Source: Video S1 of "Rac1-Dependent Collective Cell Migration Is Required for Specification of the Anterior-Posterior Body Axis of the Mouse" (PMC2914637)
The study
The authors use conditional mutants and live imaging of intact, cultured mouse embryos to test what the small GTPase Rac1 does in the anterior visceral endoderm (AVE), a group of cells in the single-layered visceral endoderm epithelium covering the embryo.

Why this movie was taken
It is the wild-type reference. An embryo dissected at e5.6 carries the Hex-GFP transgene (green), which marks AVE cells; some AVE cells may not express it, and expression increases over time, so the signal can saturate. Each frame is an extended-focus confocal projection of 39 slices, 2 µm apart. Frames are 10 min apart for about 6 h; clock in h:min, 0:00 to 5:50. Proximal is up, distal tip down. Left: GFP alone. Right: same image with individual cells hand-pseudocoloured for tracking and, apparently, the embryo's distal border drawn as a reddish line. Frames were aligned to that border, so the image edges may shift. No scale bar.

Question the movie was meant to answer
What do individual Hex-GFP cells do over this period, in shape, position and relation to their neighbours?

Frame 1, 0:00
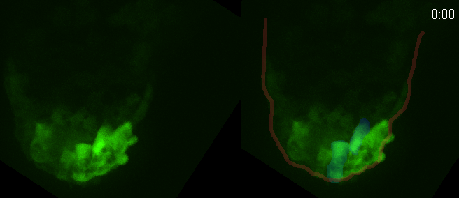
At e5.5 to e6, the mouse embryo is a cup-shaped cylinder: epiblast distally, extraembryonic ectoderm proximally, both wrapped in the visceral endoderm, a one-cell-thick epithelium. From other work, AVE cells arise at the distal tip and move proximally along one side, stopping near the epiblast-extraembryonic boundary. There they secrete Nodal and Wnt antagonists such as Cer1, Lefty1 and Dkk1, which pattern the adjacent epiblast as anterior. They must travel while remaining part of an intact epithelium, so neighbours have to give way or rearrange. Rac1, which promotes branched actin assembly and protrusion, is a natural candidate for driving this; here it is intact, giving the normal behaviour against which mutants can be judged.

The AVE still occupies the distal end of the embryo, with Hex-GFP strongest at the tip and along one flank. That lopsidedness suggests displacement is starting or about to start, probably toward that flank, though one frame cannot show motion. Several cells at the cluster's proximal edge are elongated and tapered proximally, possibly an early sign of polarity, while others at the tip look blockier. Weaker GFP cells lie on the opposite flank, and the epithelium proximal to the cluster is nearly Hex-negative: the likely territory ahead. Projection flattens the curved epithelium, so apparent overlaps needn't be real contacts.

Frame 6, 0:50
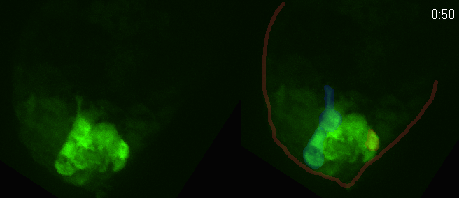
A cell at the proximal edge of the AVE is reaching into the nearly Hex-negative epithelium ahead, showing that it is polarised rather than simply pushed from behind. A faint proximal extension at 0:10 becomes a process with a splayed, apparently forked tip by 0:20 to 0:30. By 0:40 it is a thin stalk, about as long as the cell body. At 0:50 the stalk persists while a faint, fringed second extension flares beside it from the same front, so the cell seems to be trying more than one direction at once. Such probing probably uses Rac1-driven branched actin, though neither molecule is labelled. In other embryos these projections arise from the basal side of AVE cells, next to the epiblast (PMC4216468); this projection cannot show their depth.

The body stays packed against its tracked distal neighbour, so the cell reaches forward without leaving the group. At the cluster's lateral edge, another tracked cell is compact and bright, for a reason the frames do not reveal.

The cluster's abrupt change around 0:20 coincides with an altered embryo outline, probably embryo rotation, so neither it nor the lopsidedness at 0:00 is safe evidence of migration.

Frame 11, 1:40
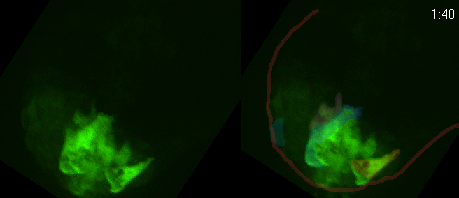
The AVE's front now involves several cells, each extending and reshaping its own processes. By 1:00 the first leading cell's thin proximal stalk has largely withdrawn and the oblique extension beside it has lengthened, so one process replaces another rather than swinging round. By 1:20 this process is thicker and forked, and the body is drawn out along it; by 1:40 the process has shortened again and the front is short and broad. In single optical sections of this cell, its length falls by about a quarter between 1:20 and 1:40. That favours probing followed by withdrawal, not a body flowing forward into its extension; actin assembly probably drives the reach and myosin contraction the retreat. The neighbour beside it becomes distinguishable around 1:10 and has a fine proximal spike of its own by 1:40, so protrusion isn't confined to one leader.

The compact lateral cell lengthens, then becomes a wedge with a long process pointing proximally and away from the cluster. The dark cleft beside it may hold Hex-negative cells rather than a tear.

The outline shifts again, so net proximal migration remains uncertain; the shape changes are more secure.

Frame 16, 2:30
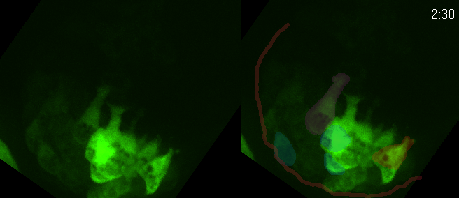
Leadership at the AVE front changes hands. The weakly Hex-GFP-positive neighbour replaces its small proximal spikes with one tapered process by 2:00, then lengthens until a long stalk with a broadened tip reaches well ahead of the cluster at 2:30. Over the same period the original leader completes its withdrawal: its oblique process disappears and the cell becomes compact, remaining against its tracked distal neighbour. Its brightness may partly reflect rounding, which thickens the cell in projection; mitosis is possible, but no division shows.

Another, untracked cell beside it extends a stalk with a splayed tip, close to where the leader's process had been, so protrusion is renewed across several cells. The dark gaps between stalks probably contain Hex-negative cells, with processes threading between or beneath them. The lateral cell's process persists to 2:20, then shortens sharply by 2:30, again suggesting cycles of extension and retraction.

The front cell's reach grows relative to the cluster itself, so embryo drift alone cannot explain it, though whole-group migration remains unproven.

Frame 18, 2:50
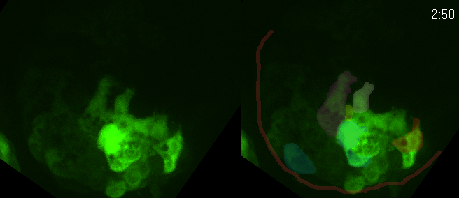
The leading AVE cells now seem to consolidate their reach rather than extend it. The front cell keeps its long, thin stalk through 2:40, but by 2:50 the stalk is thicker and the cell tapers more evenly from body to tip, as if cytoplasm is filling the process, with myosin contraction behind it a likely contributor.

Its neighbour, now tracked, spreads a flat tip with a spike on each side at 2:40, perhaps where the tip meets Hex-negative cells, then narrows to a single oblique tip by 2:50. One side withdrawing while the other persists would fit a cell choosing a direction, probably through local Rac1-driven actin assembly. The marked portion may be only part of this cell, its base hidden by brighter neighbours.

Farther along the front, fine spikes at 2:40 give way to a broad edge. The original leader stays compact without dividing, and the lateral cell re-extends, then shortens again. Clear whole-group advance is still not shown.

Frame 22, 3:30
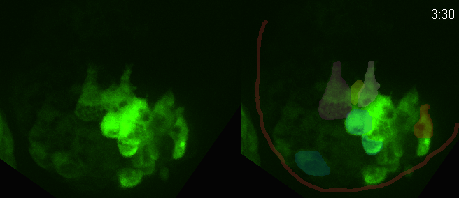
The two front AVE cells now share a flask-like form, each sending one proximal process from a broad body, as expected if one dominant protrusion outcompetes the others. The neighbour's tip bends sideways at 3:00, then straightens into an upright stalk by 3:20; by 3:30 its stalk is thinner and its body broader. The front cell's base widens while its stalk narrows, so the cytoplasmic filling I proposed at 2:50 didn't continue into steady forward flow. Dark round spots in its body are probably the vacuoles typical of visceral endoderm, largely absent from the stalk.

A small tracked cell between them exposes more surface, suggesting local rearrangement. The original leader rounds further without dividing, staying close to its distal neighbour.

Between 3:20 and 3:30 the cluster shifts proximally, farther than the distal-most GFP cell or a weak cell on the opposite flank. This favours real migration, but the abrupt step and altered outline suggest embryo rotation contributes.

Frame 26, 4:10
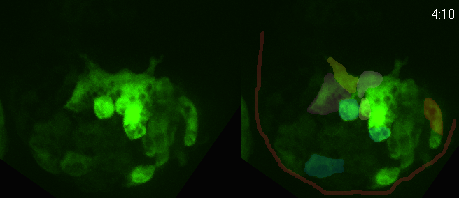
The original leader probably divides here, so the mitosis I left open now looks well supported. It stays rounded through 3:40, is joined to a second lobe at 4:00, and by 4:10 a dark cleft separates two compact cells, the second newly tracked. At 4:00 the pair straddles the parent's place and together covers about the parent's area, as daughters should, though a previously hidden neighbour remains possible. The nearer daughter stays beside the tracked distal neighbour while the other is displaced from it. In other embryos visceral endoderm divisions are coordinated with AVE migration (PMC6553843); nothing here shows that this one drives movement.

Around it, the front AVE cell withdraws its proximal stalk by 3:50 and pushes out sideways, ending as a wedge pointing away from the cluster. The brighter stalked cell beside it also loses its stalk and rounds up, while the small cell between them sends out a long, oblique proximal process. Protrusive leadership thus passes to a formerly hemmed-in cell, and another untracked cell extends a forked tip.

From 3:40 to 4:10 the cluster edges proximally over several frames while the distal-most GFP cell hardly moves, widening the gap between that cell and the tracked distal neighbour by about half a cell diameter. This is better evidence for migration than the earlier jumps.

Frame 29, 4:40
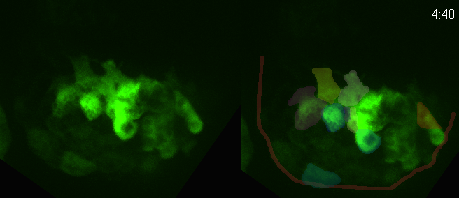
Protrusion spreads again along the AVE front, with neighbouring cells at different phases of the cycle. The small cell that had just taken the lead splays its tip at 4:20, then becomes a blunt column by 4:40, its process shortening as it widens. The stalked neighbour that had rounded by 4:10 rebuilds a short proximal process by 4:30. The front cell gains a faint second lobe proximally; in single optical sections the lobe stays continuous with one elongated, vacuole-rich body, so renewed spreading is likelier than division.

The two putative daughters of the original leader begin to part. The larger becomes less round, consistent with post-mitotic spreading, and by 4:40 a sliver of another tracked cell shows in the narrow gap between them, an early sign of neighbour exchange. Their distal neighbour looks swollen at 4:20, perhaps because a brighter cell overlaps it, then shows one large dark compartment, perhaps a vacuole, though an unlabelled nucleus is possible.

The distal-most GFP cell drops out by 4:40 while the cluster and the weak cell on the opposite flank both sink distally, so the embryo is probably tilting. The cluster makes no clear further advance relative to that weak cell.

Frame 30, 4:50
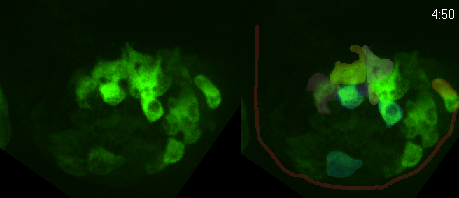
The AVE front reorganises as two leading cells close ranks. The small cell, a blunt column at 4:40, now has a broad body lying across the proximal side of the rounded putative daughter, with only a thin, hooked process still reaching proximally. The column may therefore have collapsed back into the body while the cell spread sideways. Its once-stalked neighbour changes from a knobbed process to a wedge with a sharp proximal tip. The two now abut along much of their length, closing the dark gap between their extensions. A Hex-negative cell may have given way there, although a changed viewing angle could do the same. Behind them the two putative daughters lie farther apart, with the sliver of another tracked cell still between them.

The lateral cell draws its tapered process into a smooth oval. The dark compartment in the distal neighbour persists, and the cell tapers distally, perhaps as a trailing end.

The cluster jumps proximally, but the weak cell on the opposite flank steps the same way, and what is probably the distal-most GFP cell reappears at almost its earlier distance from the original leader. Embryo tilt therefore probably accounts for much of that step.

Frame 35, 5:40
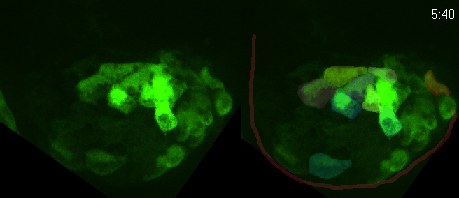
The AVE's leading cells now settle into a broad, nearly smooth front, spreading sideways rather than advancing. The small cell loses its hooked process by 5:00 and flattens; a thin new proximal spike appears at 5:30 but is gone by 5:40, leaving it a bar across the cluster. Its once-stalked neighbour also turns from a wedge into a low lateral strip, while the former front cell rounds, then lengthens away from the group. In other embryos, AVE cells that reach the epiblast-extraembryonic boundary stop, move laterally and lose their projections (PMC4216468). That may be happening here, but the boundary is unmarked, and a changed viewing angle could also flatten the front.

Behind them, the tracked cell seen as a sliver at 4:50 widens into an oblique wedge between the front pair and the putative daughters. The daughters' centres now lie about one cell diameter apart, so a neighbour probably inserts between former sisters. The daughters become more angular, fitting continued post-mitotic spreading. The lateral cell regains a taper, so shape change continues even though cluster bodies gain no clear distance from the distal-most GFP cell.

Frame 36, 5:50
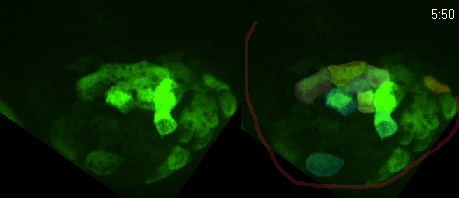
The AVE ends the movie as a compact, cobblestone-like group with no long proximal processes, so its front is still holding its place rather than renewing its advance. The small cell at the front shortens from a bar into a deeper wedge, and its once-stalked neighbour thickens from a strip into a polygon. Behind them, the smaller putative daughter loses its tapered proximal end and becomes boxy, meeting the oblique wedge cell along a broader face. Such packing suggests that cortical tension and cell-cell adhesion now shape the cells more than protrusion does, though the altered embryo outline means a changed viewing angle could contribute.

The cell at the lateral end of the front curves along the cluster's margin, keeping the group together. Across the six hours, protrusion and local neighbour rearrangement are well supported. The original leader and its distal neighbour both end roughly one and a half cell diameters farther from the distal border than they began, which favours migration. Embryo rotation makes that distance approximate, and whether this is the normal endpoint remains unknown.

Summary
The AVE moves as part of an epithelium: individual cells probe ahead and reshape while most stay in contact with Hex-GFP neighbours. At 0:00 the AVE occupies the distal tip. From 0:20 to 1:20 the original leader extends, forks and replaces proximal processes, then withdraws them by about 2:00. Rac1-driven actin assembly is the probable engine, though neither is labelled; in a companion movie of an embryo lacking Rac1 in the visceral endoderm, Hex-GFP cells stay round and near the tip. At 2:30 a weakly GFP-positive cell reaches far ahead on a long stalk; by 3:30 two front cells are flask-shaped. The original leader rounds and probably divides around 4:00 to 4:10, while protrusive activity passes to a small cell beside it. By 4:50 front cells abut more broadly, and by 5:50 they form a smooth, polygonal front without long processes.

The AVE ends well proximal to the tip, which favours migration. The clearest advance is gradual, from about 3:10 to 4:20, when cluster cells move away from a distal GFP cell; the spacing then levels off. Embryo rotation leaves distance and speed approximate. Some tracked cells separate locally, and GFP cells spread over a wider area with dark gaps.

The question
The movie answers partly. Shape is clearest: Hex-GFP cells extend and withdraw long proximal processes (0:20 to 4:50; especially 0:40, 2:30 and 3:30), then become compact (5:50). Position is less certain: the original leader and its distal neighbour both end roughly one and a half cell diameters farther from the distal border than at 0:00. However, the line joining the leader to a weak cell on the opposite flank turns steeply while its length changes little, so rotation may contribute to the path. Neighbour relations do change. The leader and its distal neighbour abut at 3:30; after the probable division one daughter stays beside that neighbour while the other lies farther off. From 4:40 another tracked cell appears between the daughters and widens there, leaving their centres about a cell diameter apart. The front cells, separated by gaps earlier, become closely packed. Without membrane labelling, exact contacts remain unresolved.

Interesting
1. Weak Hex-GFP does not mark the protrusive cells in any simple way. Dim cells carry the stalks at 2:30 and 3:30, but the original leader, brighter than either, carried one at 0:20 to 1:20 and brightened further once it rounded. Rounding, overlap and rising expression could all contribute to that. The dimmest front cell stays dim with or without its stalk. I am fairly confident that low expression is not required. Pairing a nuclear Hex reporter with a membrane marker would allow protrusion to be compared with expression cell by cell.

2. The original leader probably divides during migration, and a neighbour then probably inserts between its daughters. Division may ease neighbour exchange; divisions in this epithelium are coordinated with AVE migration in other embryos (PMC6553843), but AVE cells also exchange neighbours by intercalation (PMC3042994). I am fairly confident of the division, but not of that role. Histone and membrane reporters would confirm it; briefly blocking mitosis would test whether exchange slows.

3. Protrusive cells become a smooth front between 4:50 and 5:50. The visceral endoderm over the extraembryonic ectoderm exchanges few neighbours and forms a barrier in other embryos (PMC3042994); reaching it, or a switch toward tension and adhesion, could cause this. Confidence is moderate for the shape change, low for the cause. Light-sheet imaging with an extraembryonic marker and myosin reporter, followed by local laser cuts, could separate these explanations from rotation.

